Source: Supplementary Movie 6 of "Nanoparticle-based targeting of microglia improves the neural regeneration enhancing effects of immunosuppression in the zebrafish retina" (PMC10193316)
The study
The authors kill rod photoreceptors in living zebrafish larvae and test how dexamethasone, free or attached to dendrimer nanoparticles, affects microglia and rod regeneration. Rods express a YFP-nitroreductase fusion, which turns the prodrug metronidazole (Mtz) into a toxin inside them.

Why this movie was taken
To follow injected dendrimers, carrying a dye and no dexamethasone, in the eye during rod ablation. The larva received 2.5 mM Mtz from 5 to 7 days post-fertilization, a low, long dose meant to prolong the injury. Cy5-labelled dendrimers were injected into the pericardium at 6 days, and imaging began about 30 min later. Yellow: rods (YFP-nitroreductase). Red: microglia/macrophages (mpeg1.1 tdTomato). Cyan: Cy5 dendrimers. Single panel, in vivo confocal z-stacks of the eye, 20x objective. Scale bar 50 µm; printed clock runs from 0 to 16 h 55 min. The paper's stills are shown with and without the yellow channel, and yellow is absent from the last frame; it may have been switched off, so do not read this as rod loss.

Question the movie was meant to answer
Where are the dendrimers over time, and how do their positions relate to the microglia/macrophages and rods?

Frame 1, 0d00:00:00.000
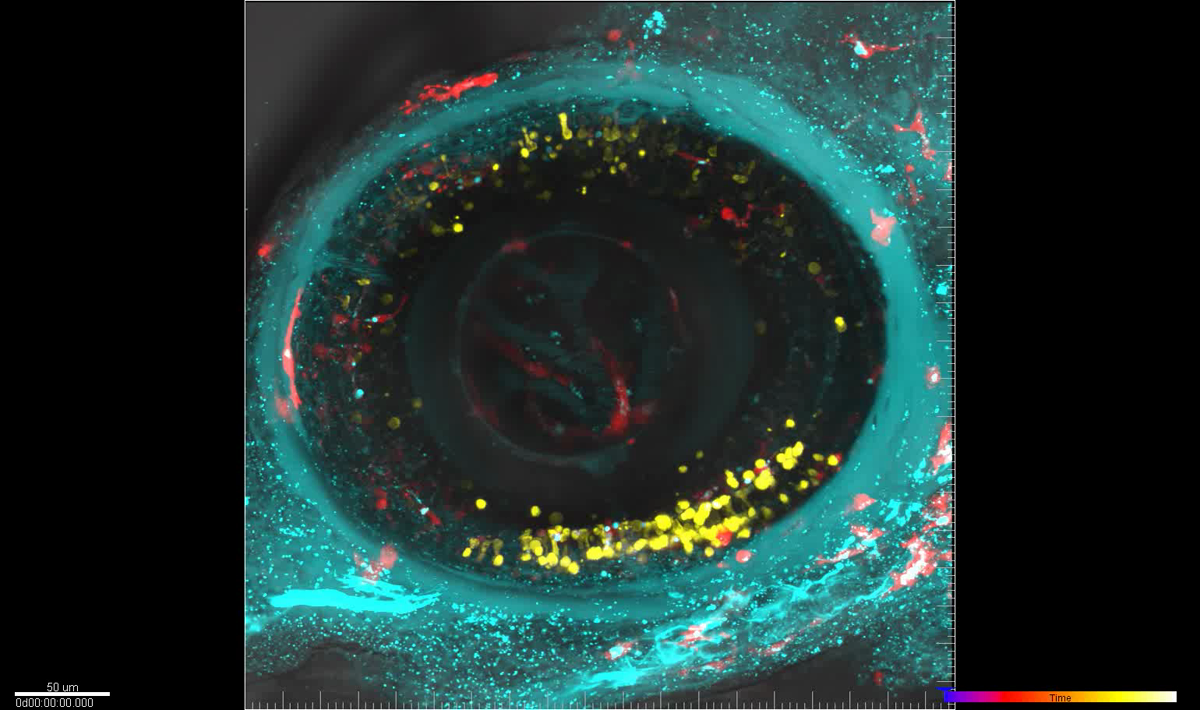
The eye of a living larva is seen through its lens, with retina around it and skin and connective tissue outside. Rods normally capture dim light, while microglia survey the retina and clear debris; related macrophages patrol the surrounding tissue. Here nitroreductase makes each rod convert Mtz into a toxin, so rods die while their neighbours are largely spared. The experiment asks whether dendrimers, released into the pericardium and probably spread by the circulation, reach the phagocytes responding to that death.

About a day into Mtz, many rods still carry YFP. They are densest in one arc of the retina, probably the ventral patch where larval rods concentrate, and sparser elsewhere. Many are rounded or fragment-like, consistent with injury, though a few remain elongated. tdTomato-positive cells lie among them, probably microglia already at the damaged layer; one compact cell abuts the dense rod patch.

Within about half an hour of injection, dendrimers have filled the tissue around the eye as diffuse signal, puncta and bright strands, possibly vessels or matrix. Several periocular macrophages overlap strongly with Cy5, suggesting early uptake. The retina holds far less, only scattered puncta, some near rods and microglia, so entry appears limited so far. Overlap in a projected stack cannot by itself prove that dendrimers are inside cells.

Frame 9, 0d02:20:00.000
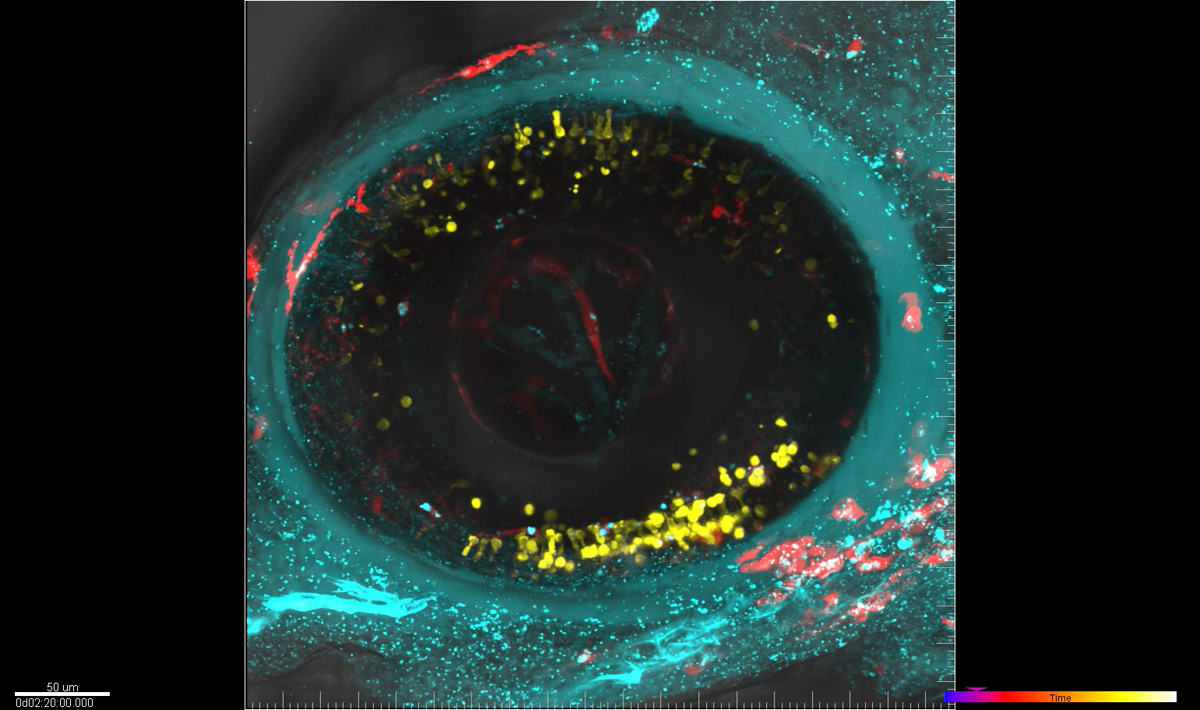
Macrophages outside the eye are mobilizing and apparently loading up with dendrimers, while the retina changes little. Over about two hours they build up in the tissue beside the dense rod patch, changing shape and position between time points, until a cluster of large tdTomato-positive cells lies just outside the eye. Many carry discrete Cy5 spots within their outlines. Similar overlap recurs in cells that have moved, which strengthens the case for uptake, probably by endocytosis into vesicles. Signals from dying rods could draw them there, but so could the abundant dendrimers or the injection itself; their position alone cannot decide. Behind the lens, an elongated macrophage also shifts and carries a Cy5 spot; it lies beside branches faintly filled with Cy5, probably hyaloid vessels, so it is probably vessel-associated.

Within the retina, a branched microglial cell reshapes but stays in place, and dendrimer puncta remain sparse, with no clear rise. Most rods persist, several of them visibly elongated, so ablation is still incomplete, as the low Mtz dose intended.

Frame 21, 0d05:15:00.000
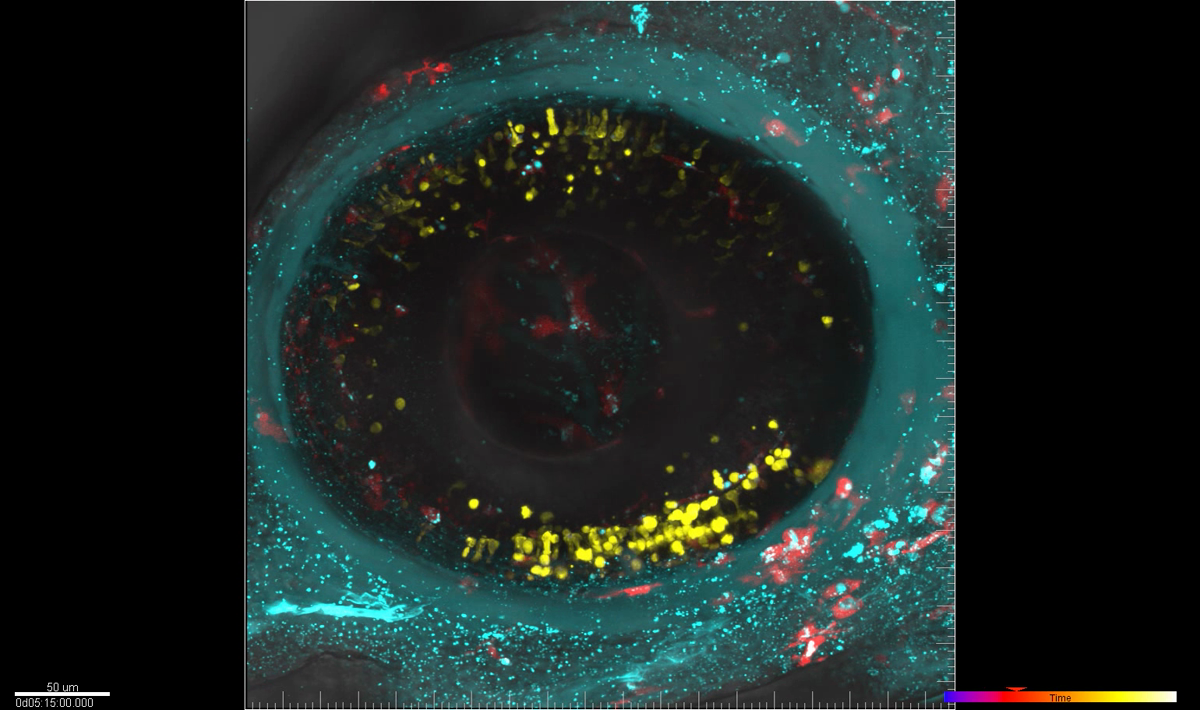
The periocular macrophages are now patrolling more than gathering. The cluster beside the dense rod patch compacts at first, then loosens over about two hours into separate cells, while others appear in the tissue elsewhere around the eye. None can be followed crossing into the retina, so rod death has not visibly drawn this group inside; earlier zebrafish work likewise reported that peripheral macrophages stay out of the retina after rod death (discussed in PMC8651297). Many still carry Cy5 spots as they move and change shape, further supporting uptake. Yet large Cy5 clumps beside them lack tdTomato; these could be extracellular aggregates or uptake by unlabelled cells. The fibrous Cy5 strands below the eye fade, perhaps as loosely held dendrimer clears, although a shift in depth could contribute.

Behind the lens, the elongated macrophage gives way to changing branched forms along the probable hyaloid vessels, some with Cy5 spots, probably vessel-associated cells in motion. Within the retina, a few small tdTomato-positive cells near rods overlap Cy5 puncta, suggesting limited microglial uptake, but puncta remain sparse. The rod pattern is almost unchanged overall, so any loss over these three hours is slow.

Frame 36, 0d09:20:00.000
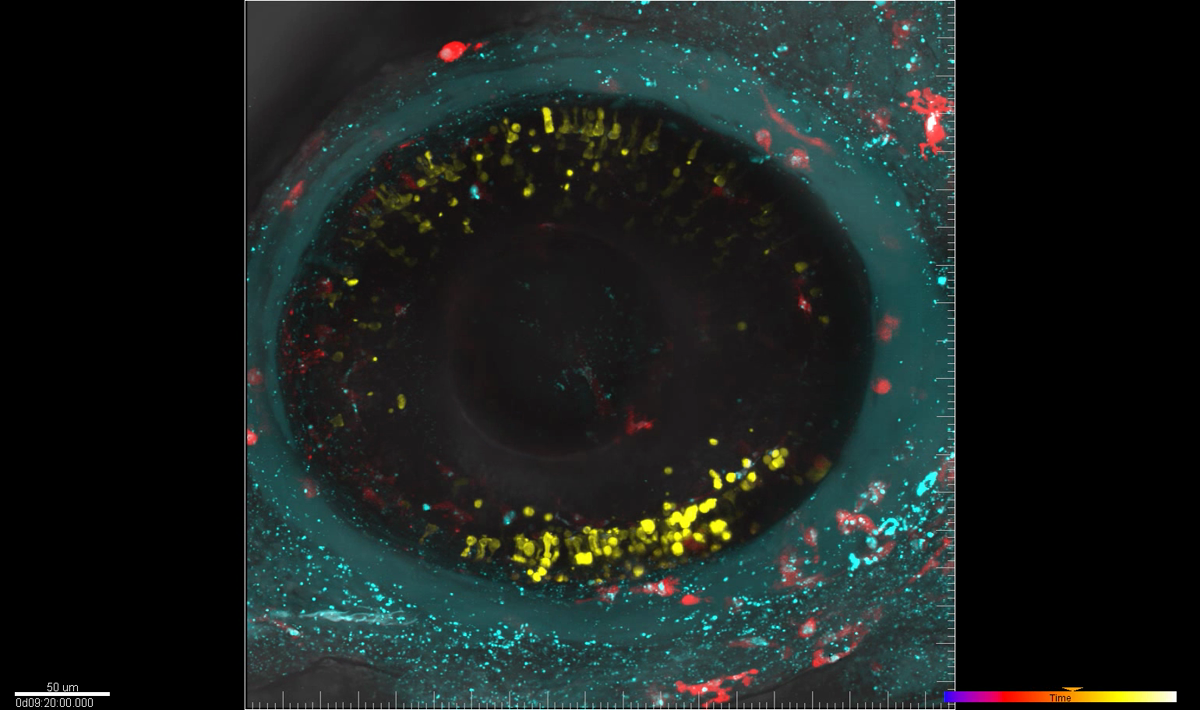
Periocular macrophages keep circulating through the tissue, while the dendrimer pool around them thins. Several stretch along the eye margin beneath the dense rod patch, then separate again; others round up farther along the rim, still without a visible crossing into the retina. Many retain discrete Cy5 spots as the diffuse signal and fibrous strands dim, as expected if loosely held dendrimer clears while ingested dendrimer is kept in endosomes or lysosomes. Some rounded cells carry little Cy5, so loading is uneven.

Behind the lens, branched phagocytes give way to one compact cell that stretches into an arc and then dims; most of the group has gone, through migration or a shift in depth.

In the retina, an elongated tdTomato-positive cell, probably a microglia, appears among sparse rods and changes shape. A few Cy5 clusters stand out near rods, some beside tdTomato signal; one moves about 40 µm through the retina to the end of the dense rod patch between 7 h 35 min and 9 h 20 min, probably carried by a cell, so local dendrimer can travel without broad entry. The dense rod patch loses about a fifth of its YFP-positive area, mostly toward the end nearest the periocular macrophages, consistent with gradual rod loss there, while most rods remain.

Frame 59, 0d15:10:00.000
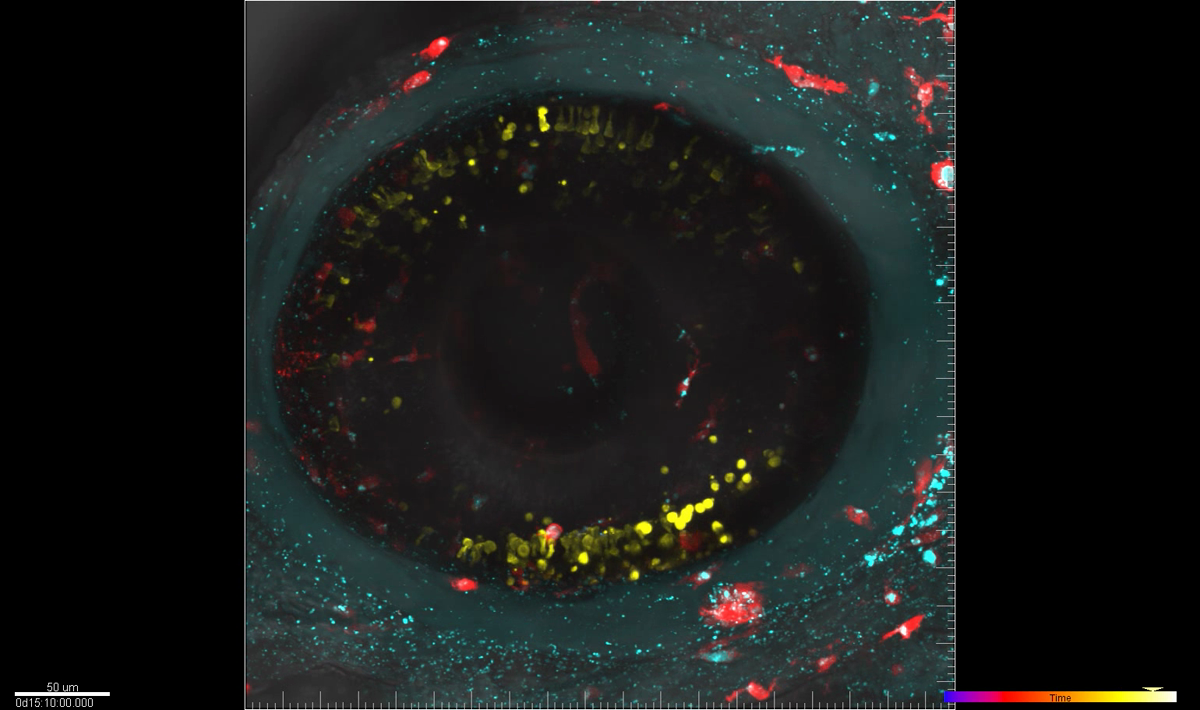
A phagocyte now joins the dying rods, while dendrimer is increasingly confined to discrete stores. A branched tdTomato-positive cell sharpens between the lens and the dense rod patch by 9 h 55 min, and a similar cell carrying Cy5 lies along the patch's lens side by 12 h 15 min. A tdTomato-positive cell points into the patch at 14 h, and a compact cell with a Cy5-rich core sits among those rods by 15 h 10 min. If these are the same cell, it probably approached from behind the lens and rounded up to engulf debris, but its identity is not continuous at every step and engulfment cannot be seen. The patch loses over 40% of its YFP-positive area, and its bright YFP bodies fall from about 48 to 27, consistent with death and clearance, though general dimming also suggests some bleaching or a focus shift.

Just outside the patch, a large macrophage, or a tight group, stays for about three hours packed with Cy5 spots as the surrounding diffuse signal weakens further. This strengthens the case for uptake and retention in vesicles. Behind the lens, phagocytes still come and go, and a slender cell nearer the patch carries Cy5. Retinal puncta remain few, so any delivery there stays local.

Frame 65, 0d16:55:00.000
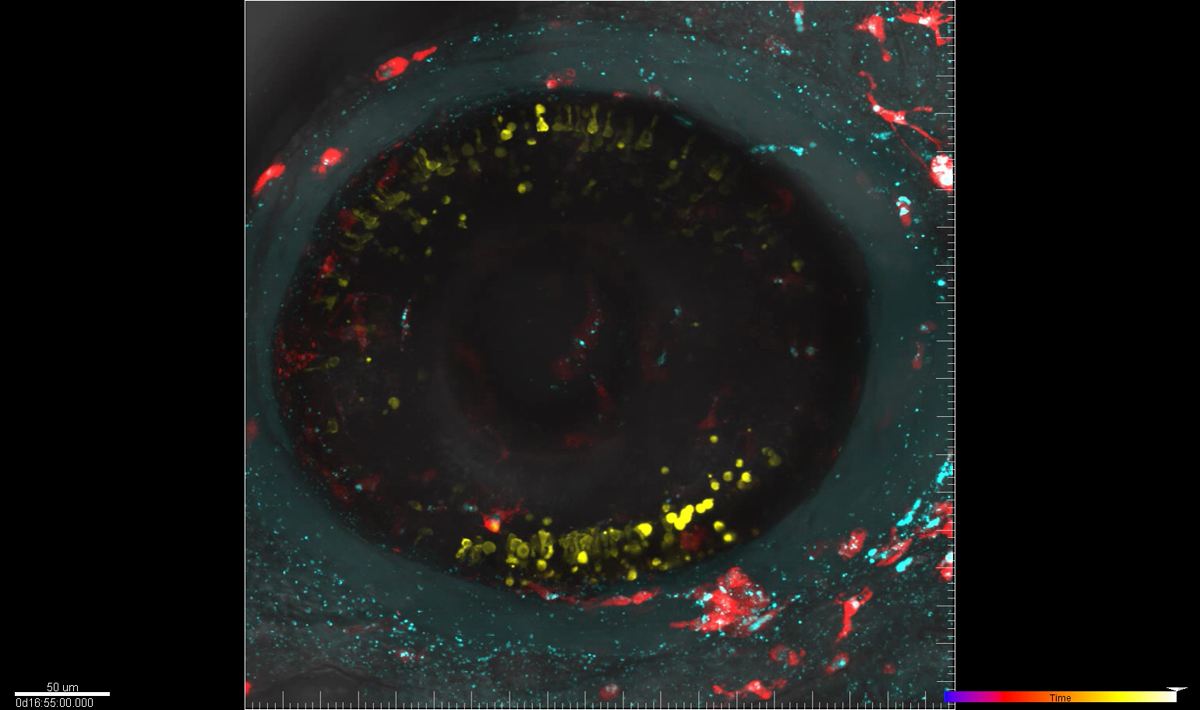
A phagocyte works along the dense rod patch and now appears to carry rod debris away. The compact cell among those rods stays rounded for about half an hour with a Cy5-rich core. By 16 h 20 min a branched cell spreads along the patch's lens side, holding a Cy5 store and, separately, a bright YFP body. Thirty-five minutes later that YFP body is gone from its place and a similar one lies about 20 µm farther along, again inside the tdTomato outline beside the Cy5 store. Stationary rods nearby did not shift, so the cell most likely engulfed the rod fragment and moved with it, although 35 min separate the images. Most remaining rods and bright YFP bodies hold their positions, so clearance is local and ablation still incomplete.

Outside the retina, the large macrophage group stays put and extends protrusions while keeping its Cy5 spots, and other cells stretch along the eye margin without a visible crossing. Macrophages now lie among the large Cy5 clumps that earlier lacked tdTomato, perhaps collecting extracellular dendrimer. Behind the lens, the arc-shaped cell disappears and the Cy5-bearing cell compacts, then dims. Retinal puncta remain sparse: nearly seventeen hours on, most visible dendrimer is still periocular, about half of the spot-like signal in or beside macrophages.

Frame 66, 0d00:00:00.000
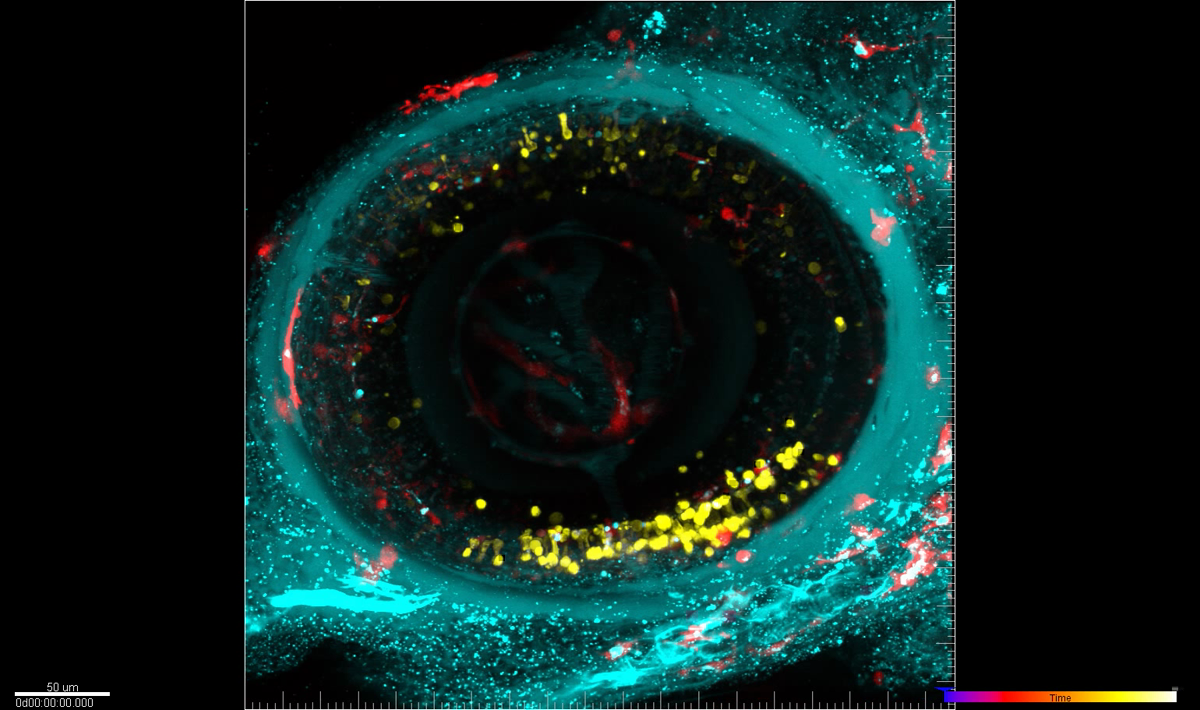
The larva has not recovered its dendrimers and rods: the clock has reset and the movie is replaying its start, so these two frames are best read in reverse, as the net change over 17 hours.

Read that way, the dense rod patch lost more than half of its YFP-positive area. Its crowded band of about 58 bright, rounded YFP bodies thins to about 25 scattered ones, especially toward the end nearest the periocular macrophages. Bleaching alone is unlikely, because some bodies stay intense and elongated rods on the opposite side become clearer, probably through a depth shift. That shift could also hide some rods here: a settled tdTomato-positive cell in the same patch dims too.

Diffuse Cy5 and fibrous strands drop sharply, while discrete spots remain with macrophages outside the eye, consistent with clearance of loose dendrimer and retention after uptake. Early Cy5 puncta among the rods also become scarcer, so the frames show no net retinal accumulation.

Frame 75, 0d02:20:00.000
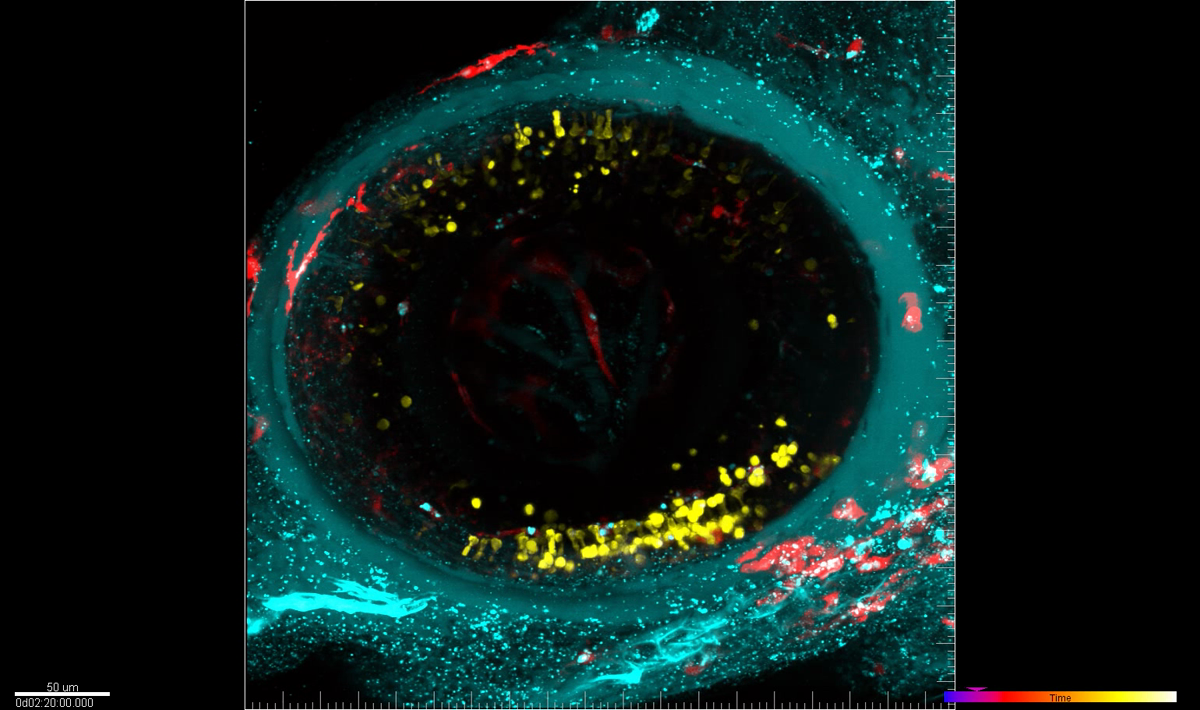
This is the replay of the first 2 h 20 min, and it refines how the macrophage cluster formed: cells already in the tissue and new arrivals both contribute, and the group shifts toward the eye. At the start, Cy5-rich macrophages lie farther along the rim and among the fibrous strands. Over the next hour, slender tdTomato-positive cells with little Cy5 appear beyond those strands. Most cells then form Cy5-speckled bands, and by the end a packed group lies just outside the rod patch. The newcomers may have taken up dendrimer after arriving, but with 35 min between images their identities cannot be secured.

On the opposite rim, an elongated macrophage branches and then stretches along the eye margin, keeping a Cy5 spot as expected if dendrimer travels inside it. The dense rod patch barely changes, so its net thinning came later. Elongated rods elsewhere already look clearer, consistent with an early depth shift.

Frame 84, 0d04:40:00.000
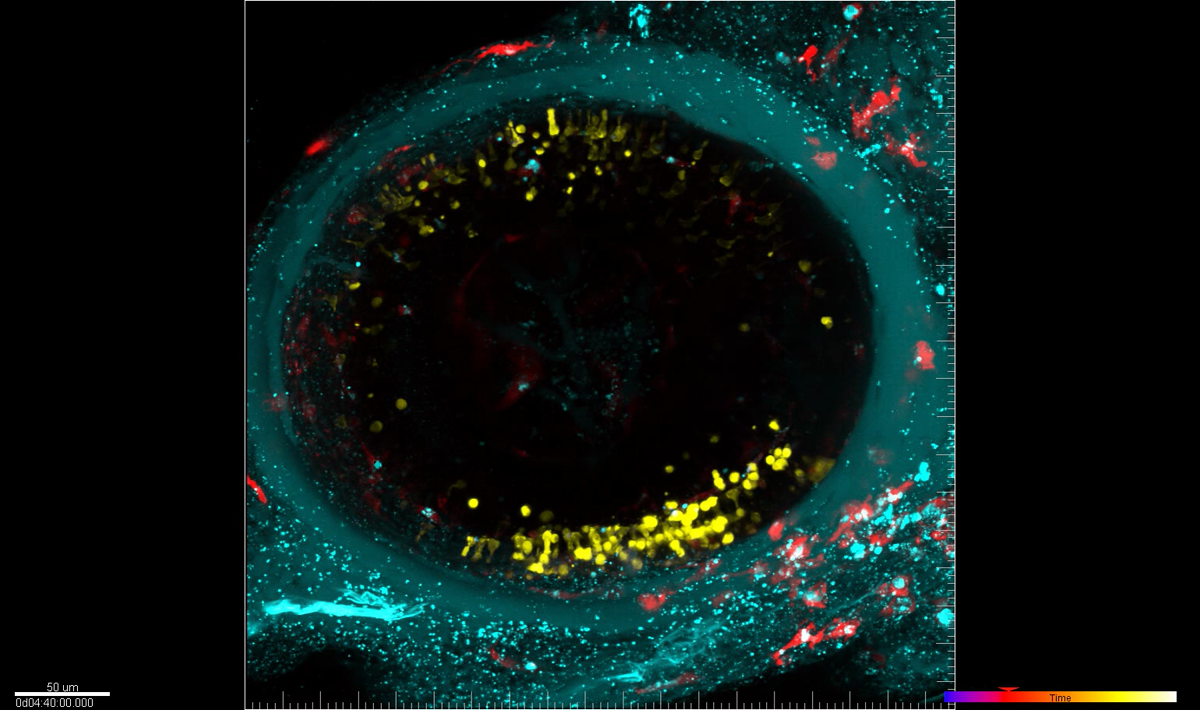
The periocular macrophages cycle quickly between crowding and patrol. In this replay they pile up tightest at 2 h 55 min, one column reaching the eye margin, then spread into bands by 3 h 30 min and mostly separate by 4 h 40 min. One cell ends against the margin beside the rod patch, but no crossing is visible. Cy5 spots stay within many outlines as the cells disperse, as expected for vesicle cargo. Meanwhile other macrophages appear farther around the eye, several carrying little Cy5, perhaps because they have only just arrived.

Cy5 strands beside the macrophage group fade, and the bright strand farther along the eye also narrows and dims around a still-bright core. Because few macrophages lie beside that second strand, their uptake is unlikely to explain all the loss; passive clearance, bleaching or a depth shift could contribute.

In the retina, a Cy5 cluster appears among the sparser rods opposite the patch by 3 h 30 min and stays, perhaps held by a microglia, though tdTomato there is weak. The dense patch barely changes overall, so rod loss remains slow here. Behind the lens, phagocytes branch along the probable hyaloid vessels, then largely disappear.

